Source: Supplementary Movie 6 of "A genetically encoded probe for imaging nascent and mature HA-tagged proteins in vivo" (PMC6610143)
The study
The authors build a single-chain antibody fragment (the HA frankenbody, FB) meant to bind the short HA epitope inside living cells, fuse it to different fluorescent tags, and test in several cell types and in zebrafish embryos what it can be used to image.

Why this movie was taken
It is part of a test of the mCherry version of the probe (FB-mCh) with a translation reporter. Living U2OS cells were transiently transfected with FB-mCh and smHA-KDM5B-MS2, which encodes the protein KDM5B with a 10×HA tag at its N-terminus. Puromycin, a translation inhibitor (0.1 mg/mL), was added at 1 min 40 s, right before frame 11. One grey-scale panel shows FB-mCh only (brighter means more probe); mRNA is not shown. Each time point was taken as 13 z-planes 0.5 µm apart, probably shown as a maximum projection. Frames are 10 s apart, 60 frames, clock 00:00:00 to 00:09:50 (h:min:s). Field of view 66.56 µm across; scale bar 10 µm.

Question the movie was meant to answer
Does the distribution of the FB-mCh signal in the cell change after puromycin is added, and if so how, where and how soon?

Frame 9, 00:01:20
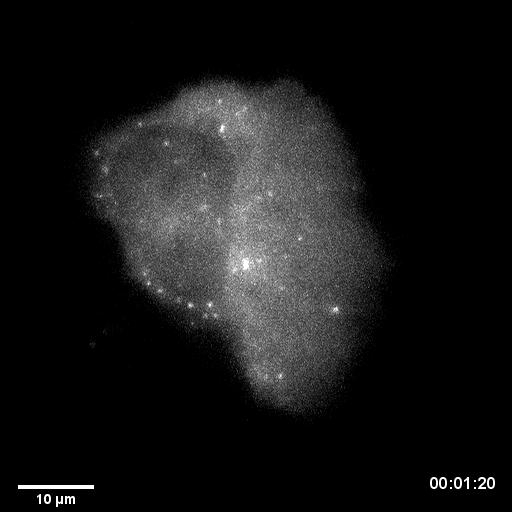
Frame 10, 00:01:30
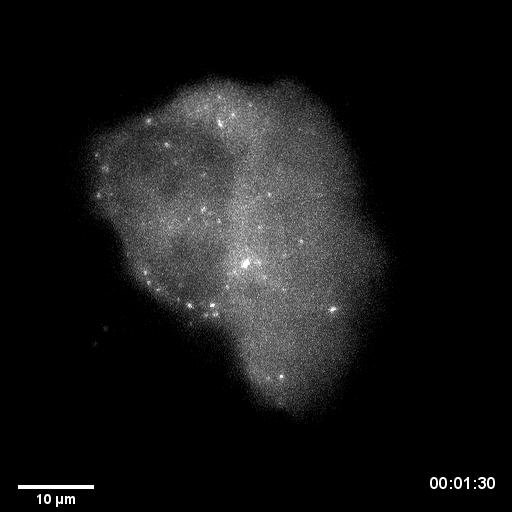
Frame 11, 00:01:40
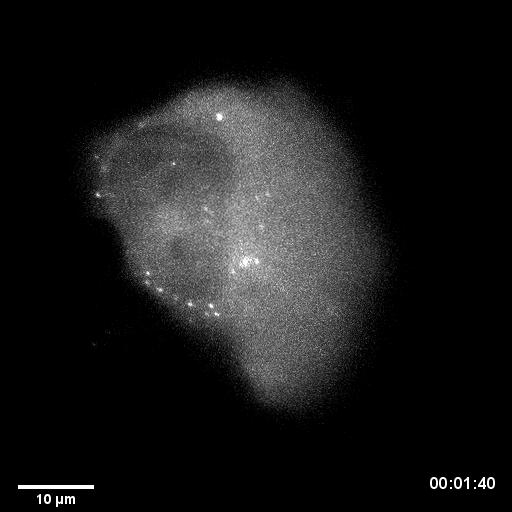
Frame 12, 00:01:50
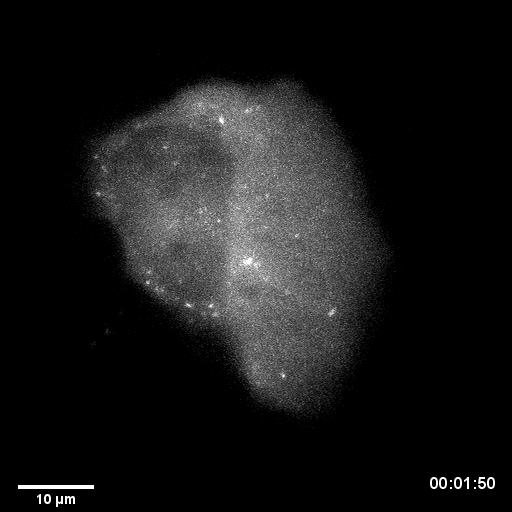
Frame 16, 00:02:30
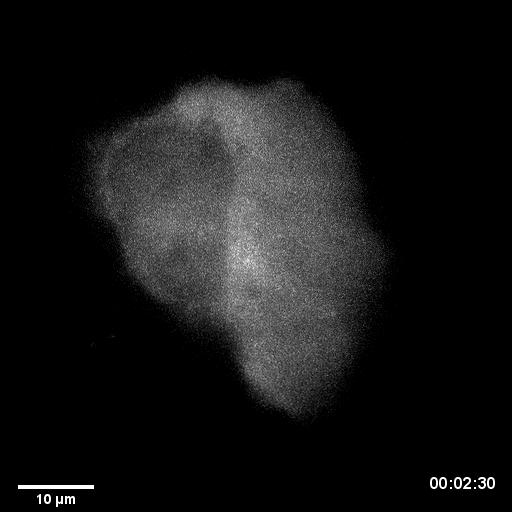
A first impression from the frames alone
A grainy local haze outlives the central cluster's bright points by tens of seconds. Seen: by frame 14 the cluster has shrunk to about one point, yet a grainy bright zone a few µm wide stays centred there in frames 16 and 17 and is nearly smooth by frame 19. Established: a freely diffusing released chain with bound probe should leave a zone this small in seconds or less. Inference: the haze may be more than thick cytoplasm. It could be many dim sites with one or two chains left, released chains briefly held by chaperones, ER or other crowded material, or sites the drug reaches late. If so, release from the ribosome and dispersal are separate steps here. Some haze surrounds the cluster before the drug and a smooth band remains afterwards, so only the excess is unexplained.

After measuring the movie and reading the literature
Central glow fades with its last translation sites
After a drug stops protein synthesis, one crowded cluster of protein-making sites beside the nucleus and the glow around it fade some tens of seconds later than most other sites in this one cell, and nothing seen requires released protein to be trapped there.

Missing first: no mRNA channel, no volume marker and 10 s sampling in this cell, so where released chains go was not seen. The lag of glow behind points was found in 1 of 3 puromycin cells examined.

Puromycin makes ribosomes drop unfinished chains, so frankenbody spots should fade. The first reader saw that beside the nucleus, where spots crowd together, a grainy glow seemed to outlive the points, and wondered whether released chains linger.

The glow is real. With the smooth late cytoplasm subtracted, a ring 0.8-1.6 µm from the cluster centre holds its pre-drug excess at frame 14, about half at 17 and none at 19. Thick cytoplasm alone cannot explain that. Grain exceeds a noise model clearly in frames 14-15, marginally in 16, not in 17.

The points also last. The central peak keeps about 40% at frames 16-17 and is gone by 19, with the glow. It is slower than 14 of 14 other spots at frames 15-16. Glow does reach half-level about 27 s after the core (90% 14-34 s, measurement noise only), and all 96 analysis variants keep the sign. Against a clean lag, the glow dips by half in frame 10, before the drug, frame 11 is defocused, and spot-free cytoplasm nearby shows a smaller excess in the same frames.

Glow was on this cluster before the drug and does not detectably widen. A cloud made by release should appear afterwards and spread. The simplest inference is that a crowded cluster empties slowly: many dim, overlapping or out-of-focus sites, each on its own schedule.

The FB-GFP cell (Movie 4) agrees on slowness: its cluster beside the nucleus stays above all 14 other spots in frames 16-19, with mRNA still there. Its inner ring tends to fade first, though that depends on the chosen centre. The FB-Halo cell (Movie 5) is suggestive but noisy: a third of core signal remains when distant spots are gone, yet the peak falls below most spots in frames 14-15, and a fixed aperture barely separates it (0.46 against 0.42). Neuron Movie 9 is too slow.

Fig. 6f plots this cell's spot count with a tail to 60-70 s; Fig. 6c has a longer tail. Neither they, Fig. 8, the Supplementary Information nor the passages read mention the glow. The nearest opened paper, PMC7490010, reports gradual puncta loss but no local cloud in the passages read.

Seen: a short-lived excess at one cluster. Untested: its cause. Local holding of released chains remains possible, about 8-10%.

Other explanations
(1) Focus and reference effects inflating the lag on top of real excess; about 18%. FOR: frame 11 is defocused; glow dips in frame 10; a nearby spot-free area also carries 4-8 units in frames 12-16, back to zero by about frame 20; left-edge sharpness drops from about 0.05-0.07 to 0.03-0.04 after frame 12; the lower-left edge excess keeps drifting to frames 35-40. AGAINST: right-edge sharpness recovers by frame 12; with the local perinuclear ring as reference the lag is still 0.8-3.1 frames; the residual is centred on the cluster.
(2) Released chains held briefly by chaperones, ER or crowded material; about 10%. FOR: the lag; at an assumed 1 µm²/s about 10% would remain within 2 µm after 10 s (calculation). AGAINST: glow predates the drug, does not clearly exceed its pre-drug level or widen; in Movie 4 the inner ring tends to fade before the core. Not excluded.
(3) Thick cytoplasm only; under 5%: the late band was subtracted and the excess still falls to zero.
(4) Bleaching; under 2%: the decay survives division by local cytoplasm.
(5) Late local arrival of drug is a version of the main explanation and not distinguishable here.

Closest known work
Nearest opened: PMC7490010 (passages). SunTag puncta in HEK-293FT cells fade over minutes after puromycin, read as chains diffusing from polysomes. Same: gradual fading after the drug. Differs: other tag and cell line; no local cloud or cluster beside the nucleus in the passages. Left as new: only the slower fading and trailing glow at one crowded cluster, in one cell.
PMC6610143 (source, passages): this movie; plots spot loss with a tail, no glow.
PMC7490009 (passages): release is nearly instantaneous in lysate and released chains should cross a cell in seconds to minutes. Differs: fixed U-2 OS cells at 5 min, no local kinetics.
PMC7921559 (not opened, abstract only): polysomes move to centrosomes, so translation sites can gather beside the nucleus; different mRNAs.
Morisaki, Wang, Wu, Yan and Pichon 2016 were seen only as citations and not tested.

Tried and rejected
Two-Gaussian fits of point plus glow were unstable (width 4.5-25 px) and not used. Whole-image registration lost the Movie 4 cluster after the stage jump: the core read zero at once while the 8-15 px ring read up to 10 times its near-zero baseline, so neither is used. Tracking it in the mRNA channel and trying four centres gave centre-dependent values: at frames 16-17 the core is -0.04 to 0.61 and the 5-9 px ring -0.22 to 0.40 with late SD 0.21-0.43; the ring lies below the core in most but not all cases. So "ring before core" there is a tendency, and the 7-13 px ring has too little signal to use. High-pass SD alone suggested grain to frame 17; a noise model leaves frames 14-16. Movie 5 annuli (4-8 px: 0.43, 1.03, 0.71, 0.61, 0.70 in frames 14-18, late SD 0.24; core 0.36, 0.32, 0.30, 0.14, 0.15) point towards a lag, but 8-15 px does not follow clearly (0.51, 0.56, 0.23, 0.40, -0.08) and the scatter is large. Gain differences in spot brightness were addressed by threshold-free peaks.

